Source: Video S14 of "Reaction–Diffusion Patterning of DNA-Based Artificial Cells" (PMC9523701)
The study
The authors build membraneless, roughly spherical condensates from cholesterol-bearing DNA nanostructures, attach different DNA strands in concentric regions, and test whether such regions can be given different functions. No living cells are filmed.

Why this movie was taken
It is the second example of artificial cells patterned with two regions. The inner region, called the "nucleus", holds a DNA template with a T7 promoter for the Broccoli RNA aptamer; the surrounding "shell" holds capture strands with a sequence complementary to part of that RNA. T7 polymerase, NTPs and the dye DFHBI are supplied in the surrounding solution. Cyan is a fluorophore on the bridging strand that anchors the template, so it marks the nucleus. Orange is Broccoli RNA bound to DFHBI, which is fluorescent only as a complex. Confocal fluorescence, one merged panel with two condensates in view. The printed clock runs from about 31 min to 16 h, with frames about 30 min apart; the reaction starts at time zero. Scale bar 20 µm.

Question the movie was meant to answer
Does aptamer signal appear in or around these artificial cells, and if so when, where, and how does its distribution change over time?

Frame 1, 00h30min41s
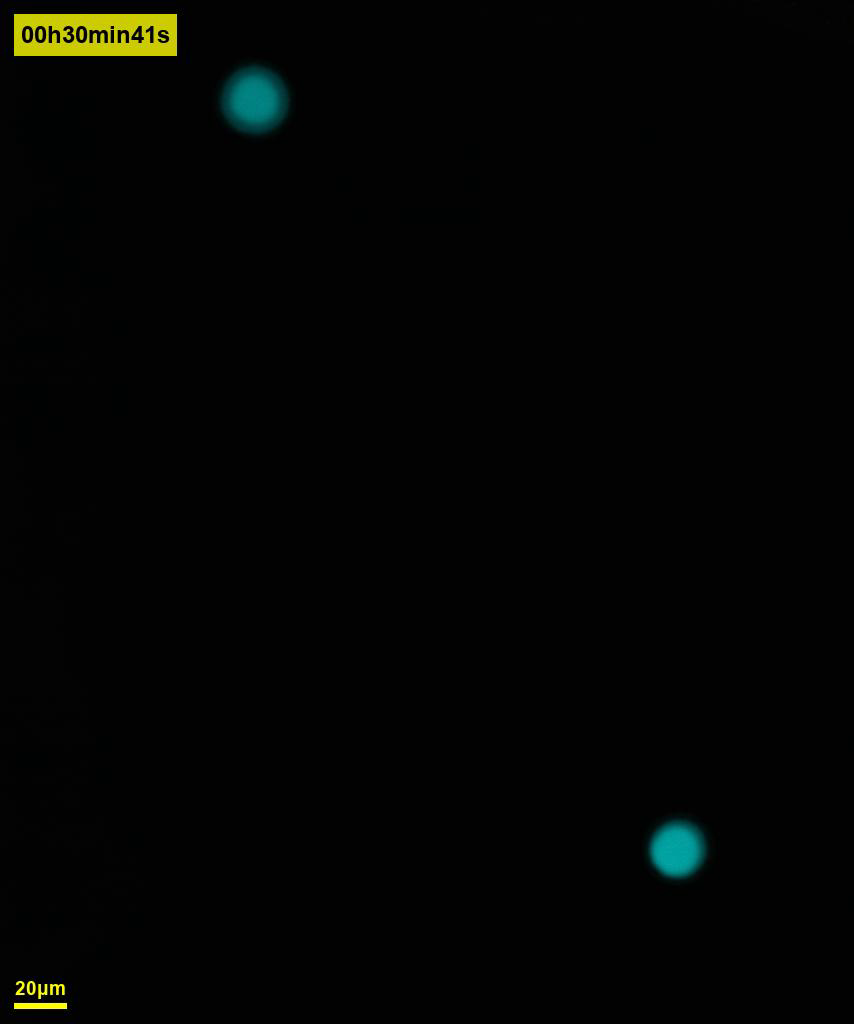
Each artificial cell here is a membraneless condensate of cholesterol-bearing DNA nanostructures, a porous network patterned into two concentric regions. In the nucleus, bridging strands anchor a template with a T7 promoter; in the shell, capture strands complement part of the Broccoli RNA. T7 polymerase, NTPs and DFHBI must enter from the solution. The polymerase should then transcribe the template again and again, and each folded aptamer should bind DFHBI and make it fluoresce. With no membrane to hold it, RNA can diffuse outward, so the shell strands are the designed trap. The experiment asks whether product made in one region collects in the other or escapes.

At about 31 min, both condensates hold their bridging strand in a round nucleus about 19 to 21 µm across at half its brightness, so the template is presumably in place. The upper nucleus has a bright core and a wide dimmer margin, probably because strand density falls off gradually into the shell. The shell carries no label of its own, so its outer edge cannot be seen here, but a bright-field recording of the upper cell (Video S16) shows the whole condensate is already about 34 µm across, with small irregular pockets in its outer region. No Broccoli–DFHBI signal is detectable in the nucleus, around it or in the solution. Transcription may already have begun, with RNA too sparse or too dispersed to register; this frame cannot distinguish that from a delayed start.

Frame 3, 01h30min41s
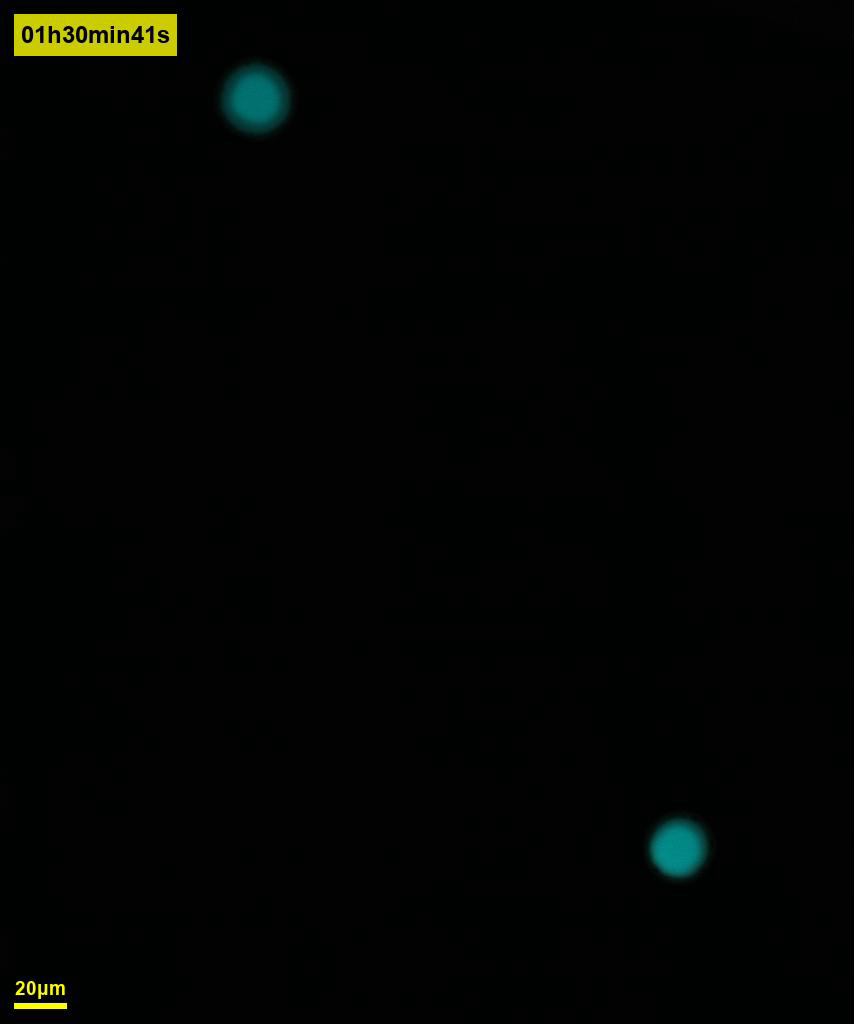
The artificial cells now carry their first trace of Broccoli–DFHBI complex, a ring around the nucleus of both at about 1.5 h that is barely above background and was absent at 31 min. The trace sits at the nuclear edge and not in the core or the solution, so the earliest detectable RNA is already concentrating where the shell begins. T7 transcription itself is fast, so a lag this long probably reflects slow polymerase entry into the DNA network, RNA escaping into a large volume, or a detection limit; the frames cannot separate these.

The bridging-strand signal has meanwhile fallen by about 15% in both nuclei, while their size and round shape hold almost unchanged. The anchored strand therefore stays confined to the nucleus. Photobleaching is the simplest explanation for the dimming; slow loss of strands or quenching in the reaction mix could contribute, so it cannot be read as loss of template.

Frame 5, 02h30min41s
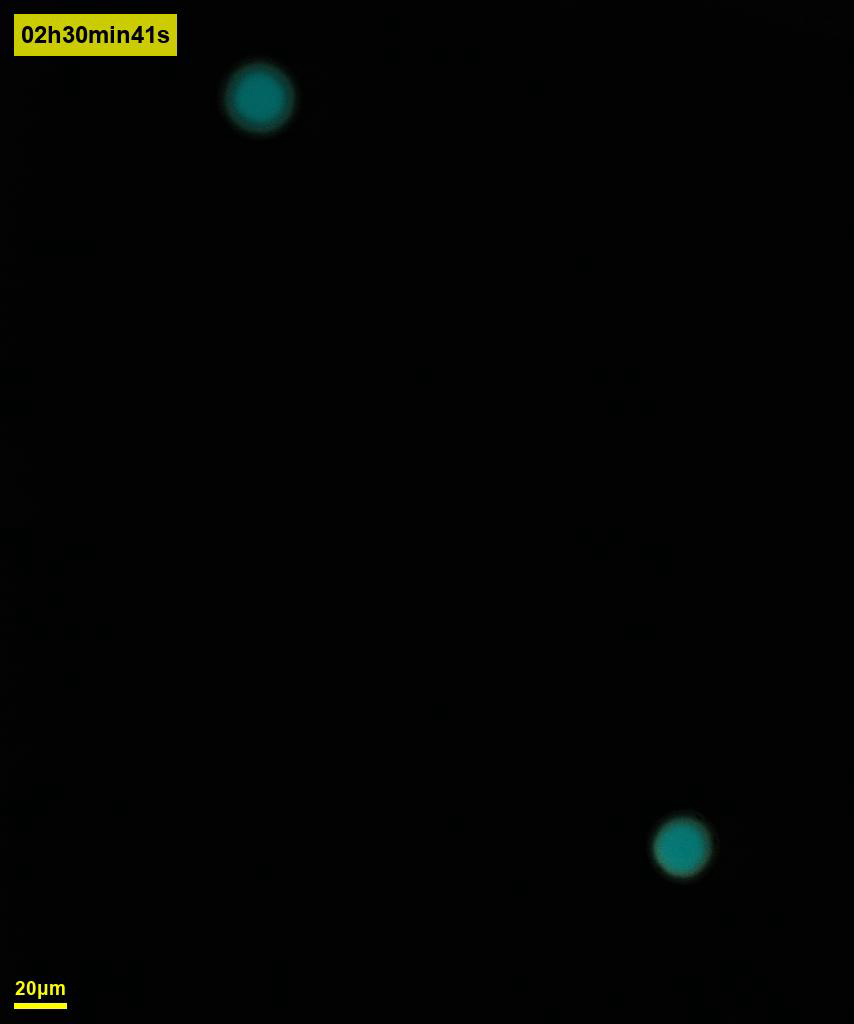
The artificial cells are now clearly accumulating Broccoli RNA that has folded and bound DFHBI. The faint ring of 1.5 h more than doubles in both cells by 2.5 h, strongest along the lower nucleus's margin. The core shows very little aptamer signal and the solution none, so the complex is concentrating at the periphery.

Capture by shell strands is the likely reason: RNA leaving the nucleus would hybridise there and be held. The ring lies at the nuclear edge, about 12 µm from the centre of the upper cell, whereas bright-field imaging of that cell (Video S16) puts its outer surface near 17 µm. RNA arriving from solution would meet the outermost capture strands first, so this position favours a source inside. A rim could also form if polymerase enters slowly and transcribes the outermost template first; this frame cannot exclude that.

In the upper cell the aptamer signal overlaps the dim margin I first assigned to the nucleus, so that margin may be shell containing some bridging strand. Bridging-strand signal keeps falling in the core, with no obvious outward spread.

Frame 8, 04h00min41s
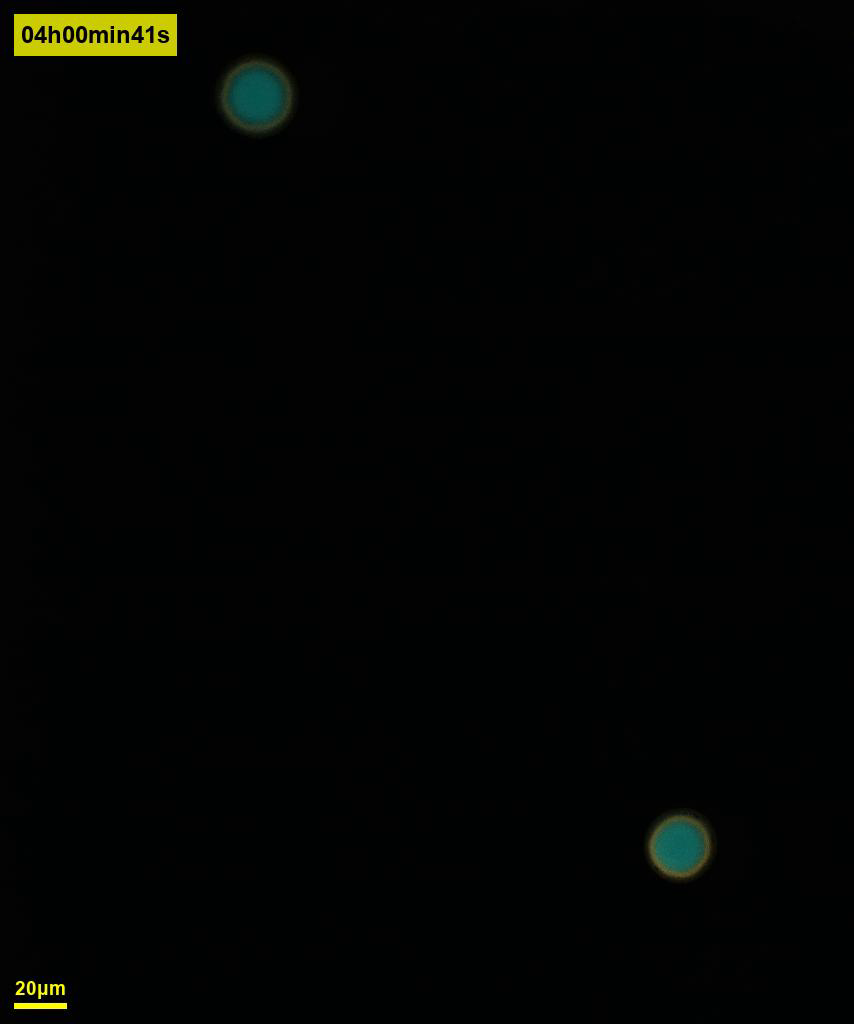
The artificial cells keep making Broccoli RNA and holding it in a distinct shell. The aptamer–DFHBI signal rises about 2.5-fold in both from 2.5 to 4 h, turning the lower cell's uneven margin into a clear ring about 3 µm thick and giving the upper cell a weaker one. The solution shows no clear signal, as expected if shell strands hybridise RNA and hold it. The ring also brightens in place without advancing inward, which favours capture over a polymerase front moving into the nucleus, though 1.5 h is short.

In the upper cell the complex is strongest about 12 µm from the centre, just outside the nucleus, while the cell's surface in bright field (Video S16) is near 17 µm. The inner shell therefore fills first and the outer shell is still nearly empty, which is what RNA coming out of the nucleus would produce and not what capture from solution would.

The nuclear bridging-strand signal keeps dimming. A weak aptamer tint over the core rises roughly in proportion to the ring, so it is more likely out-of-focus shell light than stored RNA, though RNA in transit could contribute.

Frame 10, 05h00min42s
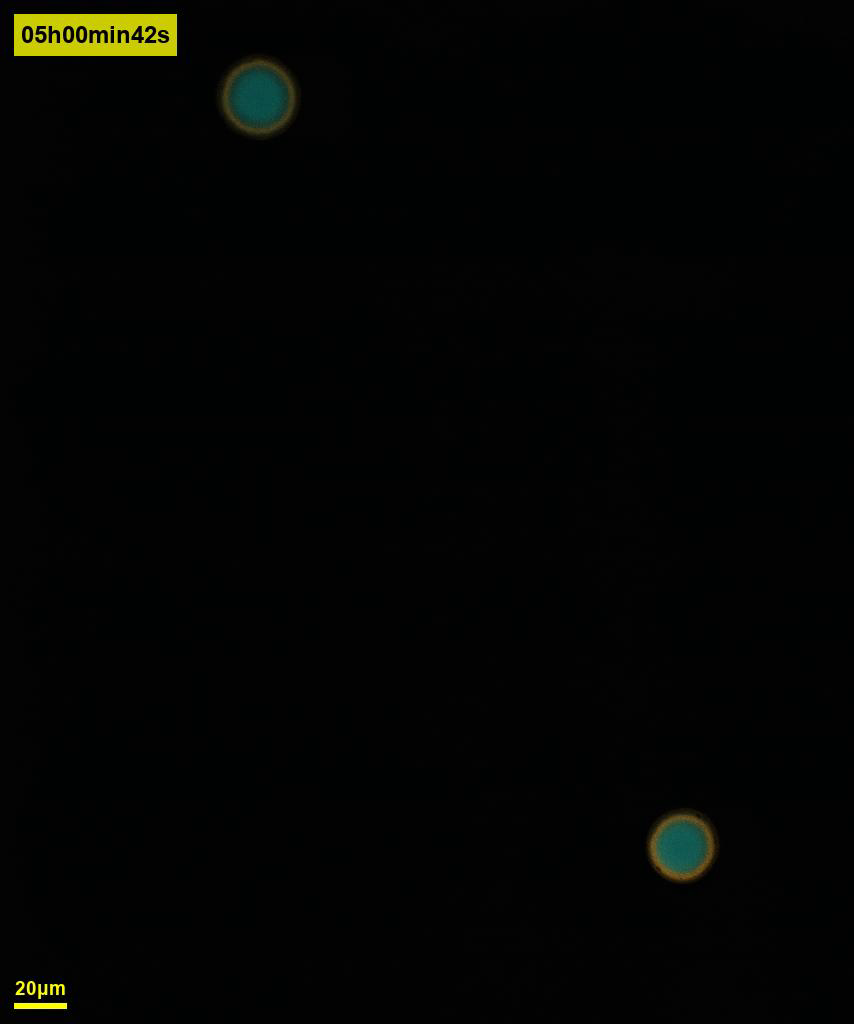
The artificial cells continue to load their shells with Broccoli RNA, and the total aptamer–DFHBI signal climbs through 4.5 h to 5 h. Polymerase is therefore probably still active, and the shells as a whole still have free sites. The upper cell's ring also brightens but stays weaker, perhaps because it holds less active template or more capture sites per transcript.

The gain is not uniform across the shell. In the lower cell the zone next to the nucleus rises by less than a fifth over this hour, the middle of the shell by more than half, and the outer zone about doubles, so the loaded region spreads outward. The upper shell behaves the same way. Inner capture strands seem to be approaching full occupancy, so newer RNA passes them and binds farther out. The cells are not swelling: in bright field (Video S16) the upper cell's outer edge does not move.

No clear signal appears in the solution. The core's weak aptamer tint still only follows the ring, which further weakens the idea of a polymerase front moving inward.

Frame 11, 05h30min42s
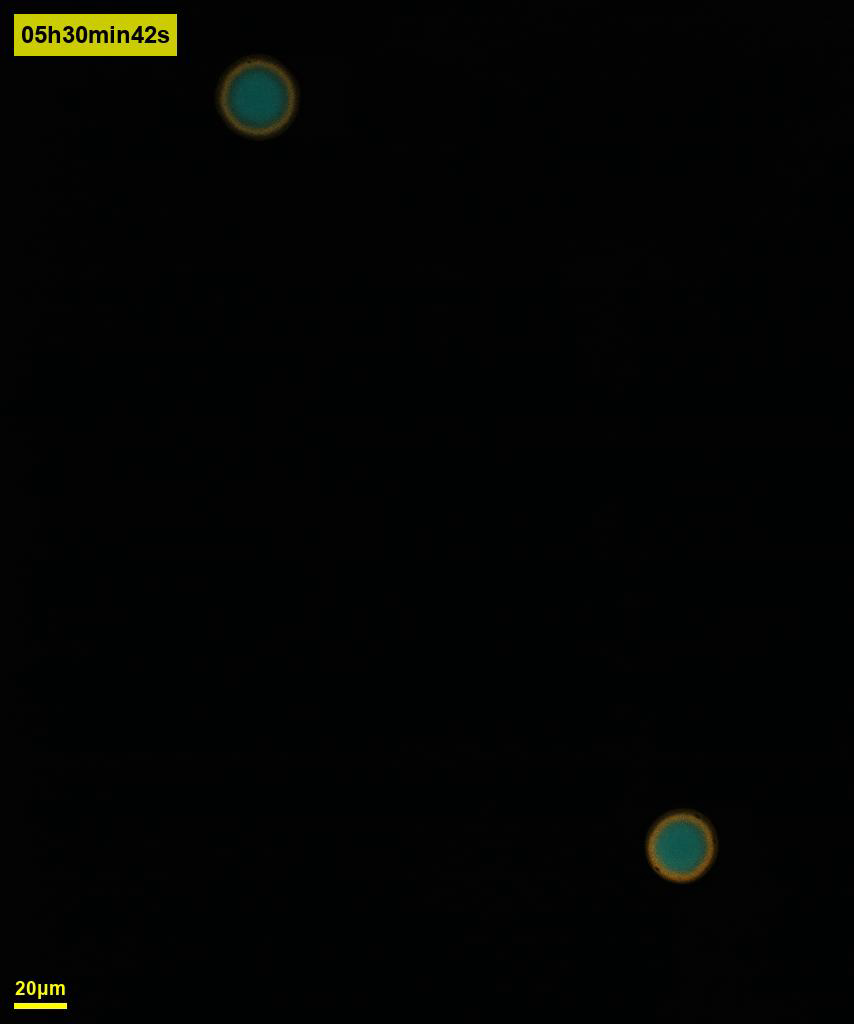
The artificial cells are still filling their shells with Broccoli RNA, but no longer everywhere. In the lower cell the zone beside the nucleus has stopped gaining aptamer-DFHBI signal over this half hour, while the middle and outer shell keep rising, the outer zone by about a third. Transcription therefore still supplies RNA, and the innermost capture strands are probably close to full. The upper cell shows the same outward shift a little later, with its inner zone still rising slightly.

The lower cell's shell now shows a bright inner band a little over 3 µm thick with a fainter fringe outside it, widest on one side. The fringe is most simply network that RNA has only begun to reach, though fewer capture strands there or a tilted optical section could add to it. Two small dark gaps near the outside of the band, already present at 5 h, persist while the surrounding shell brightens. They may be solvent-filled voids or defects in the DNA network, with nothing there to hold RNA.

The nucleus barely changes in width, and its weak aptamer tint does not grow. The upper cell's surface stays put in bright field (Video S16), so the widening of the lit region is filling and not swelling.

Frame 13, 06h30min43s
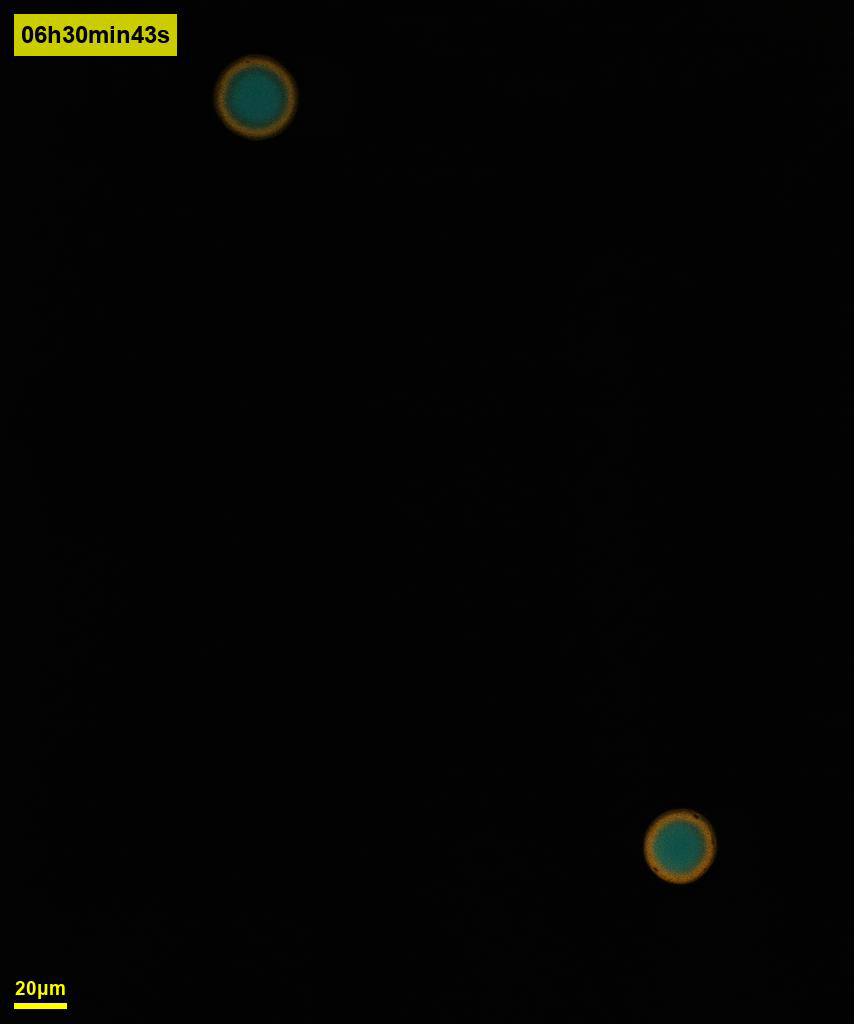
The artificial cells are still capturing Broccoli RNA, and the outer part of each shell is now catching up with the inner part. Over this hour the aptamer-DFHBI signal in the outer zone rises by more than half in both cells, while the inner zone gains only about 5%, and the lower cell's faint outer fringe brightens until it nearly merges with the inner band. The fringe therefore has capture strands that had simply received less RNA. Filling from the inside out is what RNA leaving the nucleus would produce if inner sites bound it first.

The dark gaps stay unfilled and now stand out as pockets enclosed by bright shell, which fits solvent-filled voids better than slow-filling network.

The lit region's half-maximum edge moves outward by a little under 1 µm, but the upper cell's bright-field outline (Video S16) does not, so RNA is advancing through existing shell and the cells are not swelling. The nucleus keeps nearly the same width and its bridging strand dims slightly. The weak aptamer tint over the core still only tracks the shell, and the solution remains dark, so there is no sign yet of RNA overflowing.

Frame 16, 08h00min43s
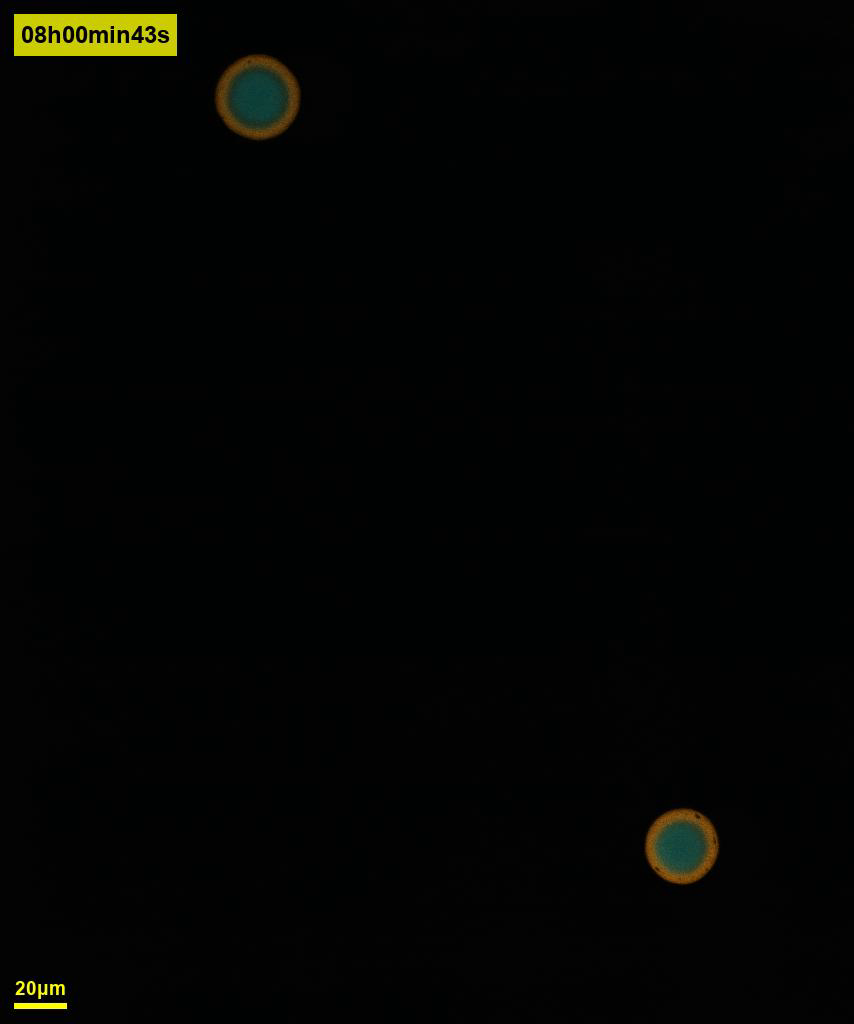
The lower artificial cell's shell is now loaded with Broccoli RNA almost evenly to its outer edge. The faint outer fringe has merged with the inner band: its aptamer-DFHBI signal rises by about a third in 1.5 h, while the middle of the shell gains only about 6% and the inner zone about 5%. This is what would happen if inner capture strands were near full occupancy and newer transcripts bound farther out. A slowdown in transcription or scarce DFHBI alone would not explain an inner zone that stays flat while the outer zone keeps rising.

The upper cell still gains signal clearly, with its outer zone up by about 70%, so its shell now looks closer in brightness to the lower one. Its earlier weakness therefore probably reflects slower filling at least in part.

Neither cell is swelling: the upper cell's bright-field outline (Video S16) stays near 34 µm across, and the loaded edge has simply reached close to it. The lower shell's pockets stay dark, further supporting voids. The bridging-strand signal dims again without spreading outward, and the core's weak aptamer tint does not outpace the shell. The solution stays dark, so RNA is not visibly overflowing, although free complex could be too dilute to see.

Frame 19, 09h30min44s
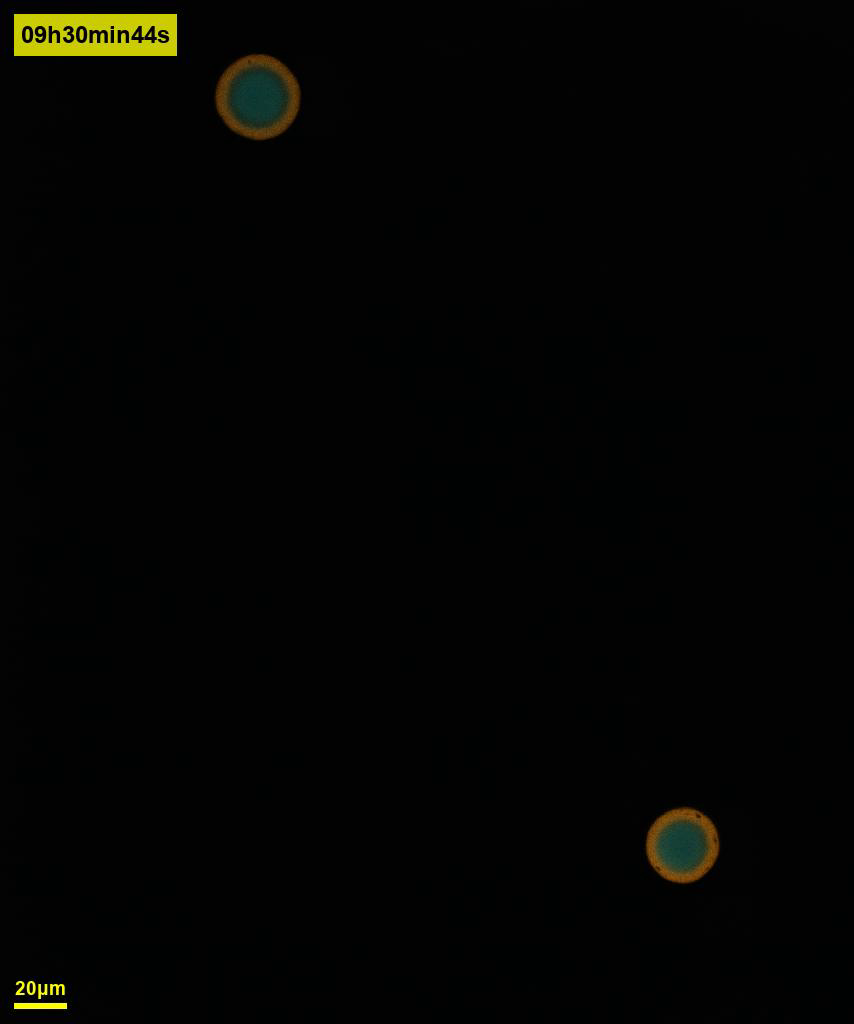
Both artificial cells have stopped gaining captured Broccoli RNA. The total aptamer-DFHBI signal peaks at about 8.5 to 9 h in both and has begun to ease by 1 to 3% by 9.5 h. Loading ends when the filled region has reached the outer edge of each shell, with the inner zones flat for hours before, so filled capture sites are the likeliest limit.

The upper cell levels off while still dimmer than the lower one; it may hold fewer capture strands per volume. That both stop together could suggest a shared limit such as spent NTPs or failing polymerase. However, condensates in another recorded field (Video S13), with thinner shells of about 3.4 µm against 4.3 µm here, reached about 95% of their maximum by 6 h, when these two were at about 70 to 80% and still filling. Loading time therefore follows how much shell there is to fill, which favours local saturation. The dark solution does not show whether transcription continues, because uncaptured RNA could be too dilute to see.

The complex already in the shell stays there, consistent with stable hybridisation, and the lower shell's pockets remain empty. The bridging-strand signal fades a little more without spreading.

